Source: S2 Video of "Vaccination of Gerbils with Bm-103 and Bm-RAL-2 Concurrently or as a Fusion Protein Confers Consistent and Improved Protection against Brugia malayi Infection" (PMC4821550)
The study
The authors vaccinate Mongolian gerbils with recombinant proteins of the filarial worm Brugia malayi in alum, challenge them with infective third-stage larvae (L3), and measure worm burden, female fecundity and antibodies. They also test in culture what serum from vaccinated gerbils does to L3.

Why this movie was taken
It illustrates the culture assay for one condition, B. malayi L3 with anti-Bm-103 serum plus peritoneal exudate cells (PEC). A companion movie shows L3 with serum from alum-only gerbils plus PEC. In the assay, 20 L3 were cultured with pooled serum at 1:20 and 200,000 thioglycolate-stimulated PEC from unvaccinated gerbils; larvae were scored by motility and morphology at 48 h. Single panel, light microscopy; no fluorescent marker is described. The first and last frames show different views. Time of filming and frame interval are not stated; the printed bar reads only "100 pixel".

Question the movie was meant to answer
In anti-Bm-103 serum with PEC, what are the movement and appearance of the larvae, and how are the cells placed relative to them?

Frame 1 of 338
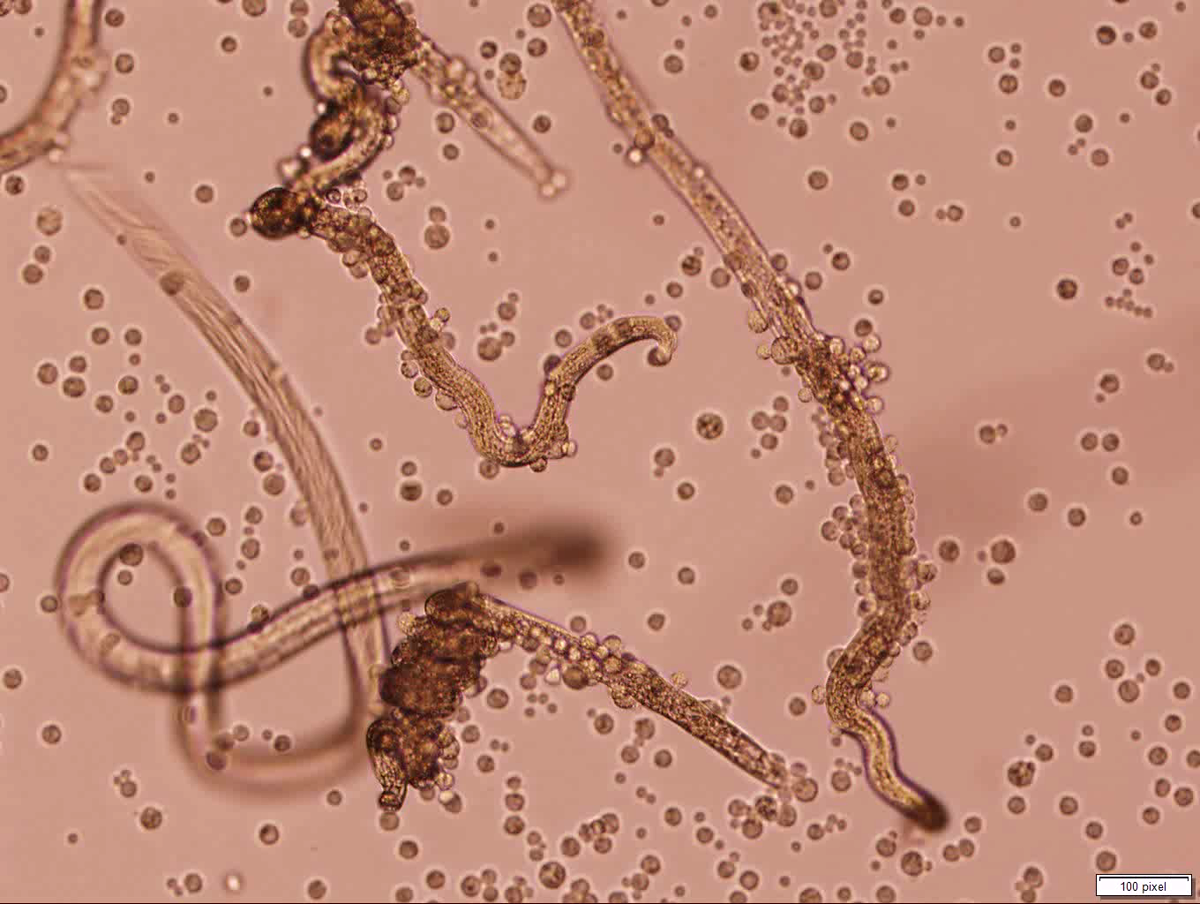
The system is a parasite facing host effector cells. A *Brugia* L3 is a pressurised tube: a collagen-rich cuticle over hypodermis and longitudinal muscle, which bends the body against internal fluid pressure. Thioglycolate-stimulated PEC are usually rich in macrophages, with some granulocytes, though these unlabelled cells cannot be typed here. In other work the native Bm-103 lies in the L3 hypodermis, beneath the cuticle [PMC6762197]. If antibodies bind antigen exposed at the surface, Fc receptors could anchor the cells to a target far too large to engulf, letting them attack it from outside. The assay asks whether such attachment accompanies larval damage.

The larvae are already in contrasting states. Several carry round cells along much of their length, in places as a crust, while many other PEC remain free on the dish floor. These coated bodies are kinked and granular, and two have dark, compacted segments where the body is crumpled or tightly wound, so tissue breakdown, lost turgor or spastic contraction are all possible. By contrast, one long larva keeps a smooth, looped outline with few if any cells clearly attached; its blur and doubled streaks suggest it is moving and partly above the focal plane. Adherence is therefore uneven. One frame cannot establish death, or whether cells caused the damage or gathered on larvae already failing; antibody dependence needs the control-serum movie.

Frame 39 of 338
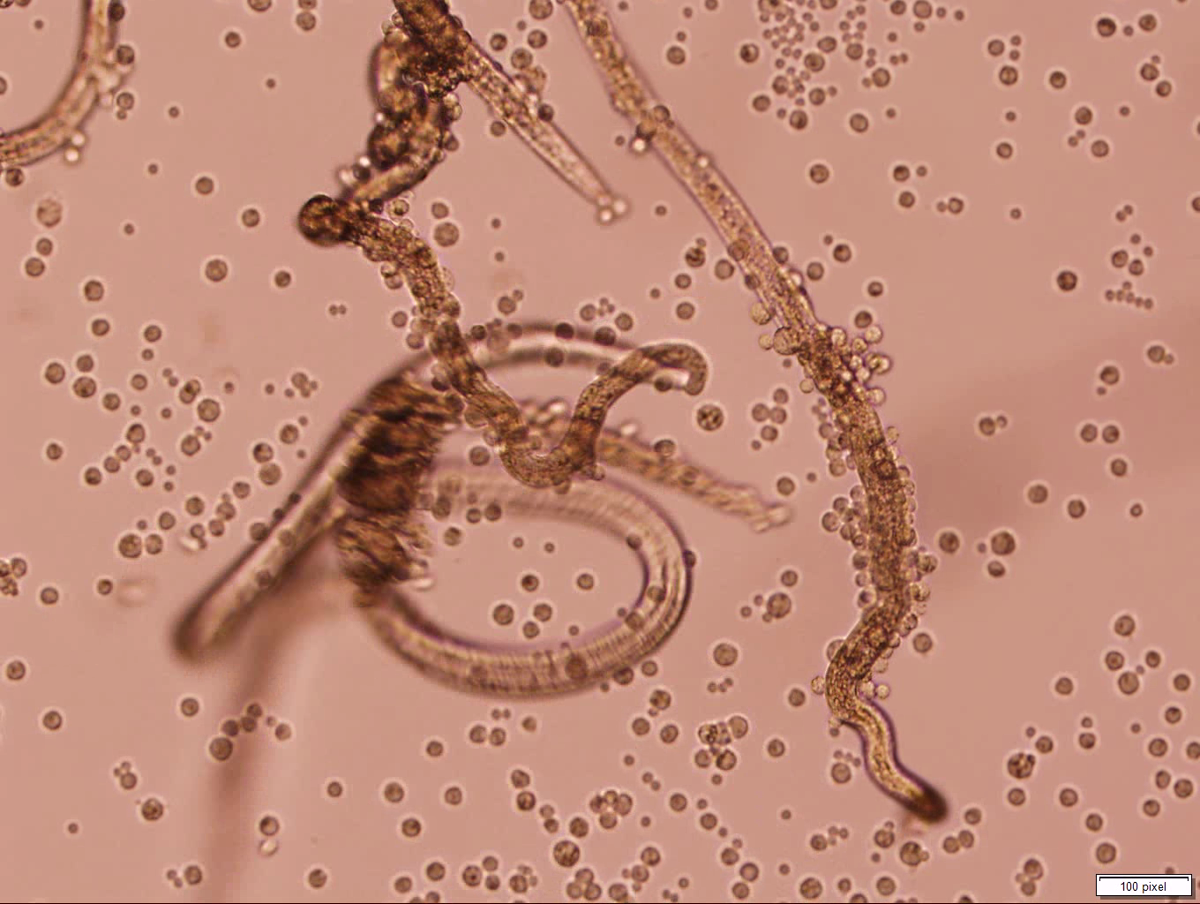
The smooth larva is alive and strongly motile. It swings its ends and repeatedly opens and tightens its loops, so its nerves, longitudinal muscle and pressurised body still work together. In nematodes, muscle shortening on one side against the fluid-filled cavity and elastic cuticle produces such bends. PEC seen through it seem mostly to lie on the dish floor rather than ride with it, so few appear to have gained a hold.

The coated, crumpled larva beside it shows no clear bending of its own. The thrashing body only jostles it at first, but late in the interval hauls it abruptly, over several body widths, to the kinked larva, which also shifts largely as a unit, by about its own width. The long coated larva and most floor cells hold position, so this is local dragging, probably by snagging, rather than recovered motility. Many PEC stay on the dragged body, which suggests firm adhesion. Heavy coating thus accompanies immobility here, but which came first remains open.

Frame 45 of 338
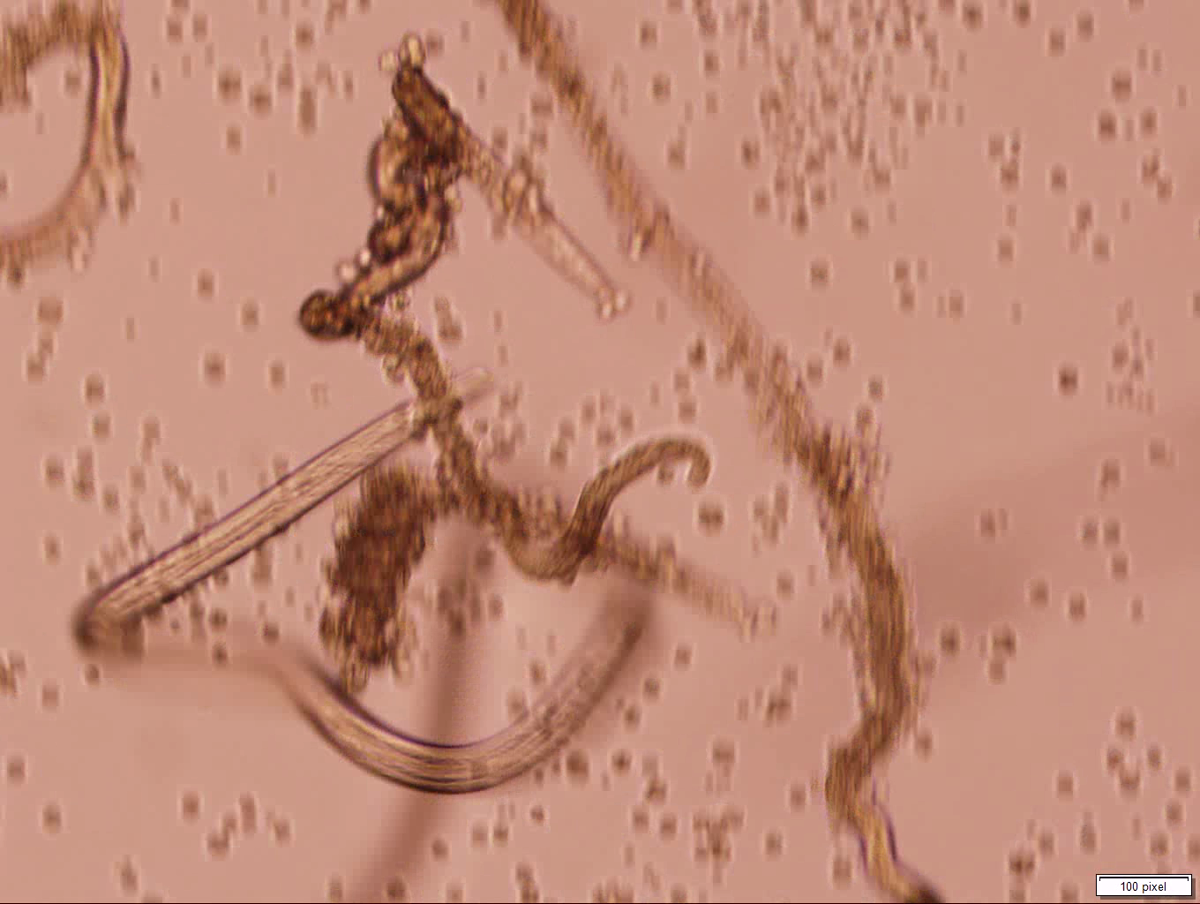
The smooth larva keeps its neuromuscular control and continues to thrash. Its closed loop opens, the rear of the loop folds into a sharp bend, and one arm straightens into a stiff rod, while another stretch sweeps out of focus as it swings to a different depth. Straightening after tight coiling suggests that muscle can still relax and that internal pressure and cuticle recoil are preserved. Its outline stays largely free of cells; the few dots along the rod could be attached PEC or floor cells seen behind it.

The crumpled larva is jostled and changes outline slightly as the smooth larva crosses it, yet it shows no coordinated bending and keeps its PEC crust through the disturbance, which again suggests firm adhesion. The kinked and long coated larvae hold their shapes. Their late displacement matches that of the floor cells, so it is a shift of the view, not movement. The shift brings in the kinked larva's knotted upper part, where a few cells cluster at the tip.

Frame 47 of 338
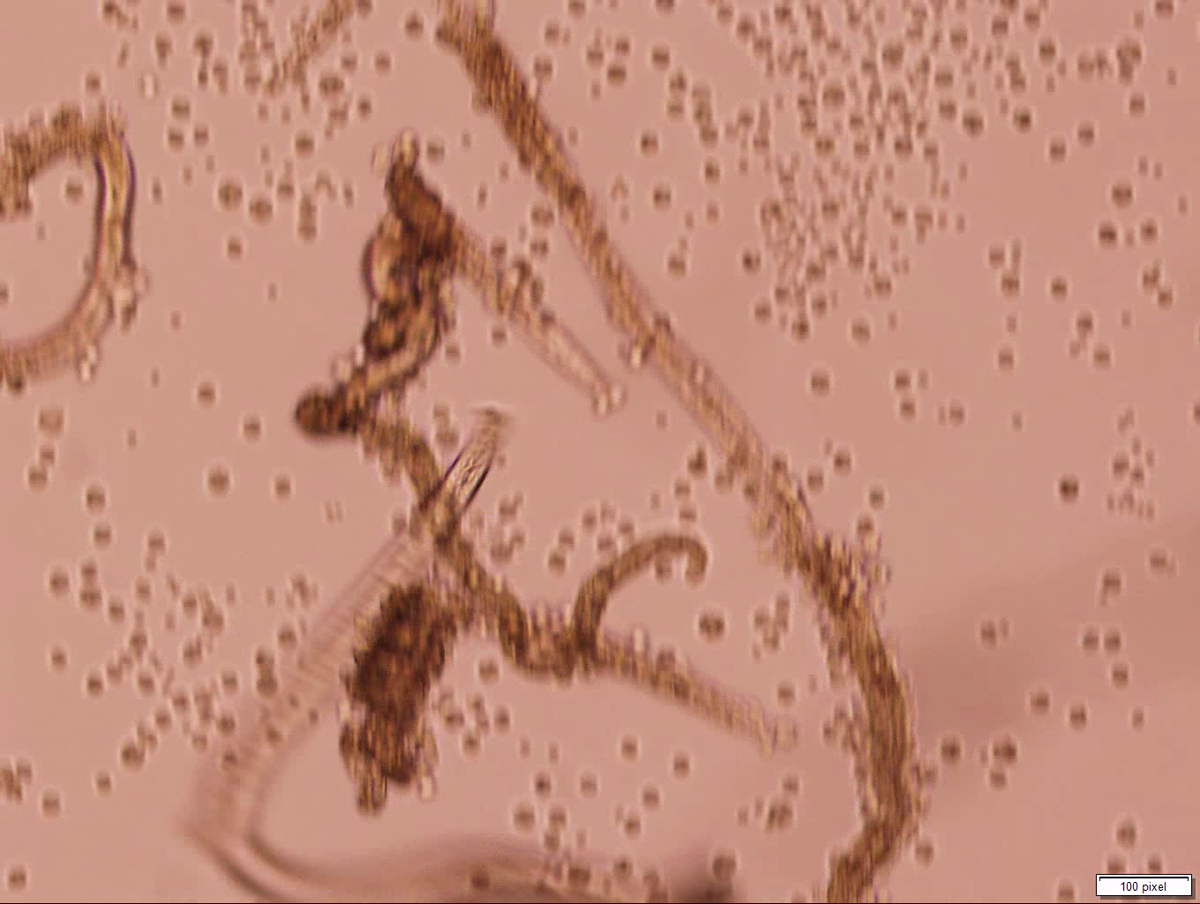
The smooth larva bends again, redistributing curvature along its body. Its sharp rear fold relaxes into a broader curve while the straight arm pivots more steeply, and its near end pushes farther past the kinked larva. The comb-like streaks on the arm are motion blur, not cuticle damage. Opening a tight fold this quickly probably combines muscle relaxation on the inner side, contraction on the outer side and elastic recoil of the pressurised cuticle. The far end sweeps through another depth and then partly out of view.

The exposed end carries no obvious PEC, although a newly revealed area shows many cells free on the floor. Cell supply alone therefore seems unlikely to explain the bare surface; thrashing may shear cells off, or this larva may expose less antibody target.

The crumpled larva shifts slightly beyond the movement of the view as the smooth body passes, keeping its crust. The kinked and long coated larvae show no bending of their own.

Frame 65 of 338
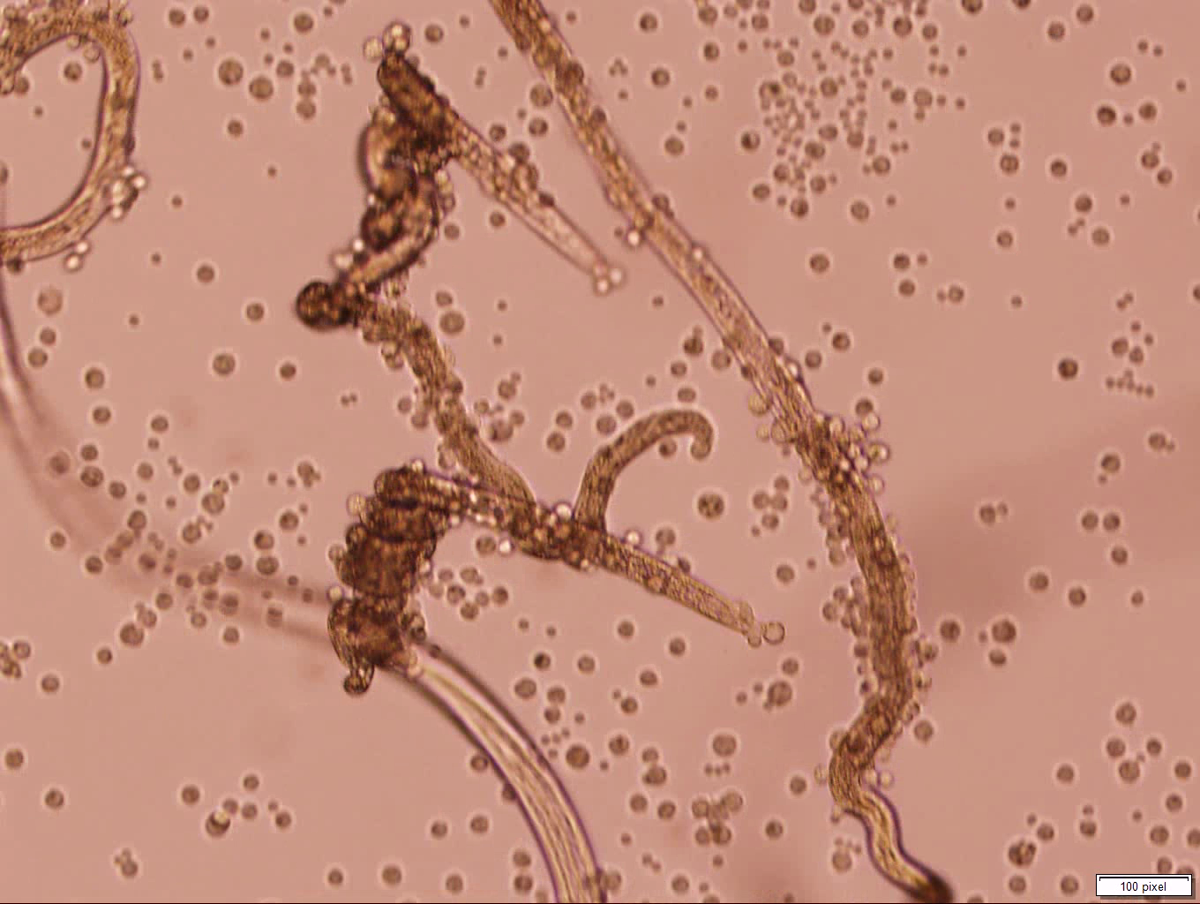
The smooth larva alternates between coiling and extension, so it still drives repeated whole-body bends. It curls beside the crumpled larva, sweeps an arm across the kinked one, coils again, then opens into a long arc. Where that arc comes into focus, the outline is even, lengthwise internal structure is visible and no PEC are clearly attached, consistent with preserved turgor and tissue. The arc passes the crusted body without visibly picking up its cells.

The crumpled body holds its shape through these sweeps. Sharper focus shows it pleated like an accordion beneath its PEC. The pleated column is about twice as wide as the narrow segment leading out of it, and its folds overlap like stacked turns, so the larva is probably wound into a tight corkscrew rather than buckled lengthwise. Spastic contraction could lock such a coil; loss of muscle control or turgor is another possibility. The narrow segment crosses the kinked larva, so the earlier joint dragging may reflect real entanglement.

A shift of view reveals the long coated larva's wavy, narrower end. PEC crowd its middle but are sparse there, so attachment varies even along one body, perhaps with antigen exposure or local surface damage.

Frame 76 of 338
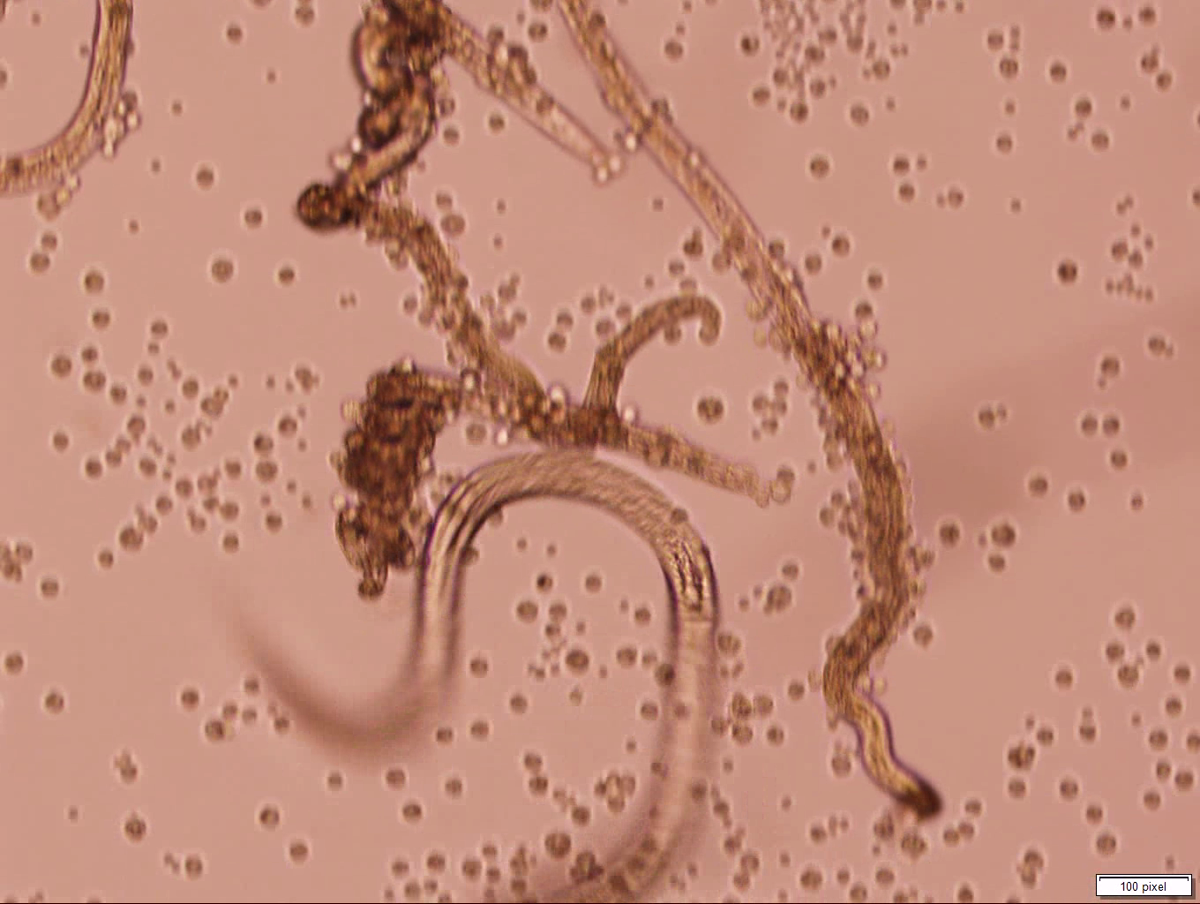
The smooth larva switches from extension into a deep bend, so its muscles can still be activated differently along the body. The long arc first becomes an S, its blurred arm swings down behind the crusted larva, and the near arc then tightens into an arch. Neighbouring bends of opposite sense imply that muscle shortens on one side in one region and on the other side in the next, while turgor keeps the tube from buckling. The larva sweeps off the crust without visibly taking PEC with it, and the dots along its arms are probably floor cells seen through the transparent body.

As the arch rises against the kinked larva, the narrow segment tilts away from it, beyond the final shift of view, and the hooked part is displaced a little too. This timing fits passive pushing through the tangle better than active bending. The pleats and attached cells persist, as does the long coated larva's shape, so none of the coated bodies shows renewed motility.

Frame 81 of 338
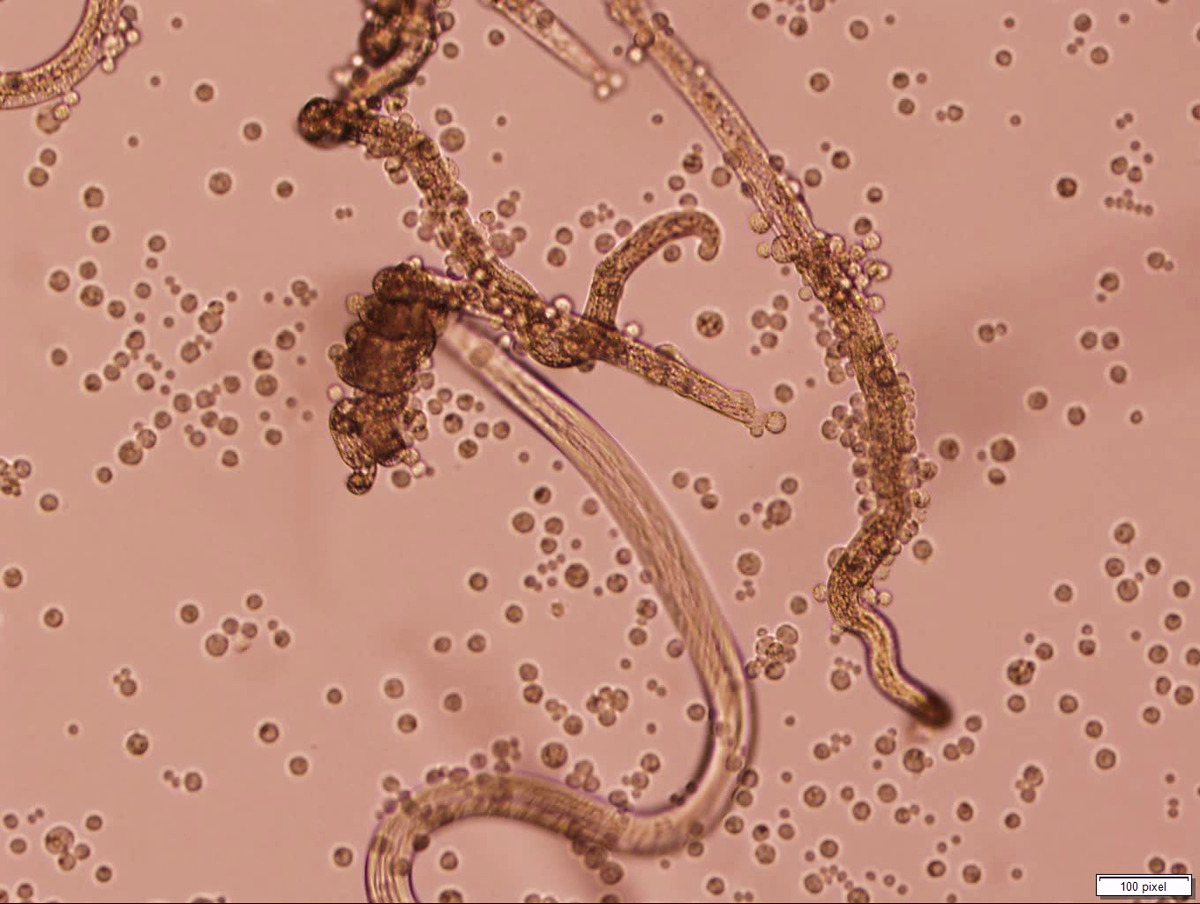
The smooth larva releases its deep arch and bends elsewhere, so contraction still shifts along its body. The arch first tightens, then opens quickly, changes little for a moment, and finally extends into a long shallow arc as a reverse curve sharpens farther back. Muscle on the inside of the old bend has probably relaxed, with turgor and cuticle recoil helping the tube straighten. Its forward part fades at the crusted larva, probably by passing at another depth. Cells border the rear curve, but whether they are attached or on the floor is unclear; the extended arc remains largely bare.

Once the arch stops pressing, the narrow segment tilts partly back about its crossing with the kinked larva, and the crumpled body moves slightly with it. This recoil supports passive leverage through the tangle. Sharper focus resolves individual round PEC along the long coated larva, still dense at mid-body and sparse at its wavy end. Neither it nor the kinked larva bends.

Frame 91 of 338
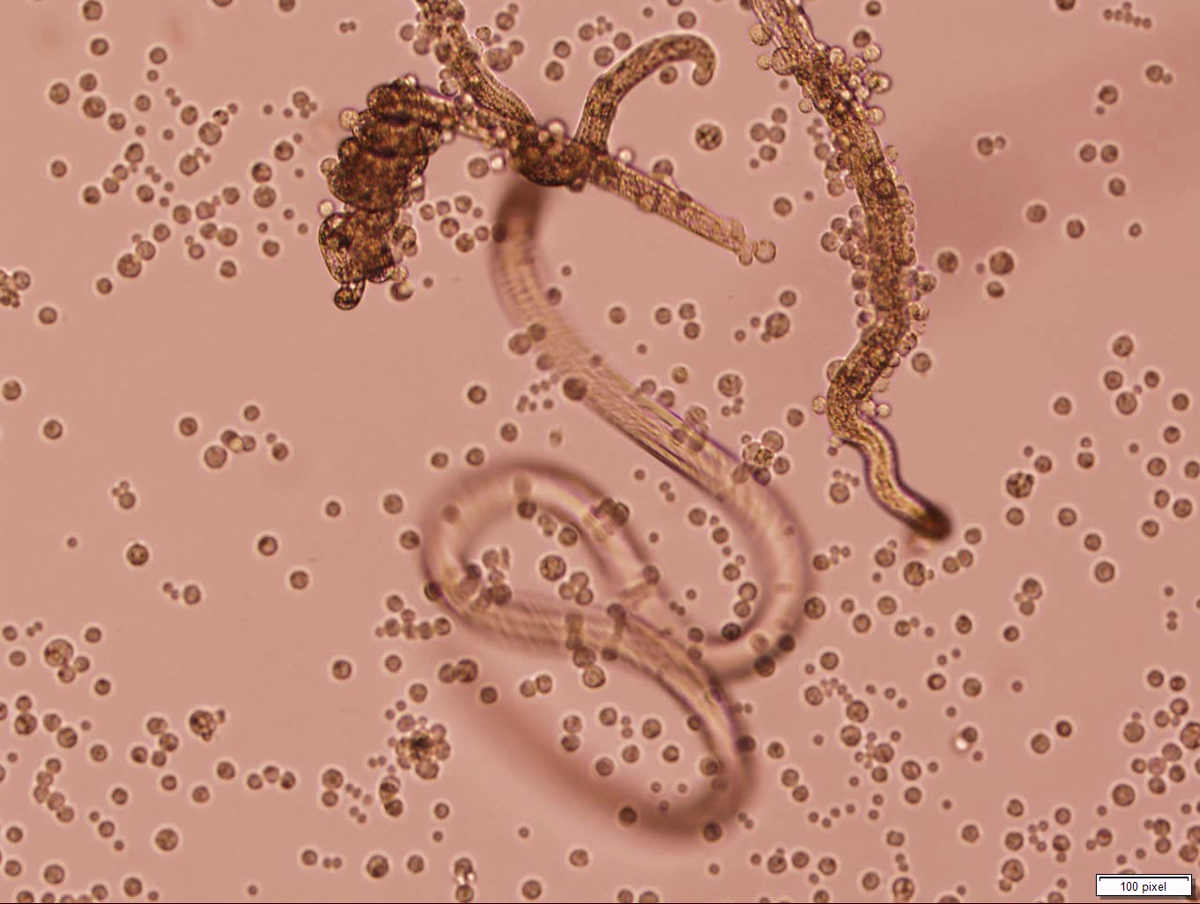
The smooth larva withdraws the part lying across the crusted larva and throws its body into new bends, so neuromuscular control remains intact. A faint blurred stretch first appears beyond the crust, supporting the earlier idea that it was passing at another depth. It then pulls back, folds sharply beside the crust and swings toward the kinked larva's crossing, while the rear gathers into overlapping loops. Dark, blurred stretches at the folds probably mark body turning steeply through depth, not damaged tissue. Folding and reopening within a few frames, with no lasting kink, again fits working muscle and retained turgor.

The withdrawal neither hauls the crusted body along nor visibly strips its PEC, so contact alone does not attach these larvae to each other or transfer cells. The crumpled and kinked bodies shift only slightly relative to the floor cells, consistent with passive nudging; the long coated larva stays still. Most of their large displacement is movement of the view.

